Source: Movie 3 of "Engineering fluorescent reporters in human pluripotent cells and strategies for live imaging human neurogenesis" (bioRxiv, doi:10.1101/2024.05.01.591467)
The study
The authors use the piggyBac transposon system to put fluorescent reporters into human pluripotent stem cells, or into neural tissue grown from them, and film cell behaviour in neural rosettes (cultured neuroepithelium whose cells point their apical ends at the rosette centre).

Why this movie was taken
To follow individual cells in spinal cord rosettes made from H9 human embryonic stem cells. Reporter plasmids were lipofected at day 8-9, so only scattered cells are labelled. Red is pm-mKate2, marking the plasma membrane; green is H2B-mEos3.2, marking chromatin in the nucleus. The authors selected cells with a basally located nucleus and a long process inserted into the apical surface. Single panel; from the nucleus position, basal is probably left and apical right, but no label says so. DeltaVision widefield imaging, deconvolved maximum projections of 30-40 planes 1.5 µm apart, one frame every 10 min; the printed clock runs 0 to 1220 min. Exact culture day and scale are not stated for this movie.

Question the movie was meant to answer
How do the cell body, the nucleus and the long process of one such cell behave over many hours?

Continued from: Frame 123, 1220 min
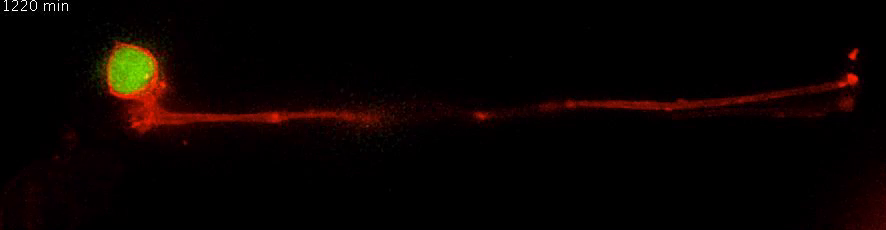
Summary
In this spinal cord neuroepithelium, one cell spans the tissue with its nucleus basal and a long process reaching the apical surface. Its main event is at the apical tip. A bright cap is marked off by 110 min, loses its bridge at 120-170 min and lies across a dark gap by 320-400 min. The bending process meets or overlaps it at 410-450 min; it is separate again from 470 min, comes close once near 740 min, then lies farther away and stays separate to 1220 min. This is probably apical abscission, yet the process stays extended. The soma meanwhile advances basally at 80-110, 340-360 and 460-480 min and shifts apically at 640-670, around 800 and after 930 min; each apical shift stalls or reverses. H2B shows the nucleus stretching, indenting and rounding, probably under actomyosin and microtubule forces, and always uncondensed when in focus. Basal protrusions at 90-140 and 470-490 min are transient, as is an extension at the soma-process junction at 1100-1220 min. The neck beside the soma pinches and refills at 250-370 min. The process buckles at 420-440 min, and its bends often shift basally. The soma leaves focus around 510-560 and 710-780 min, and ends displaced sideways, round and still basal.

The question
Largely answered. The cell body stays basal, making short reversible excursions; the nucleus deforms but shows neither mitosis nor a sustained apical return; the process bends and remodels and loses its tip. Frames at 110, 170, 340, 490, 860 and 1220 min show the cap separating from the endfoot. The authors list this movie as apical delamination. In chick, basal nuclei, tip shedding and then process retraction mark differentiating neurons (PMC7252506), so a newborn neuron is the likelier fate. The limits matter: no junction, cilium, actin, fate or cell-cycle marker is present, so a thin bridge after 170 min cannot be excluded and shedding is read from membrane alone. Retraction is not seen. The view shifts to follow the cell, so only distances within it are meaningful, and brief nuclear events could be missed while the soma is blurred. This is one cell.

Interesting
1. The process keeps its reach for many hours after the cap comes off. By contrast, in the paper's F-tractin movie of a cortical cell, the actin-rich tip leaves the apical surface within about 15 minutes of its peak brightness. Here the end may still hold on to neighbours, or lack contractile pull. Fairly sure of the delay, unsure of its cause. Test: image N-cadherin, ZO-1, actin and a cilium marker in 3D, and cut the process with a laser to see whether it recoils.

2. Bends form in the process and shift basally (420-520 and 1080-1160 min). Soma and tip stay equally far apart as it buckles at 420-440 min, so the process may hold spare length that buffers movement. Moderately sure; neighbours or bending in depth could contribute. Test: label neighbours and track shape in 3D.

3. The neck beside the soma pinches to a thread and refills (250-370 min), while the apical gap opens and stays open except for contacts. The cell may run reversible constriction near the soma and irreversible constriction at the tip. Fairly sure of both pinches, unsure that they share a mechanism. Test: image myosin, centrosome and Golgi reporters, then inhibit myosin acutely.

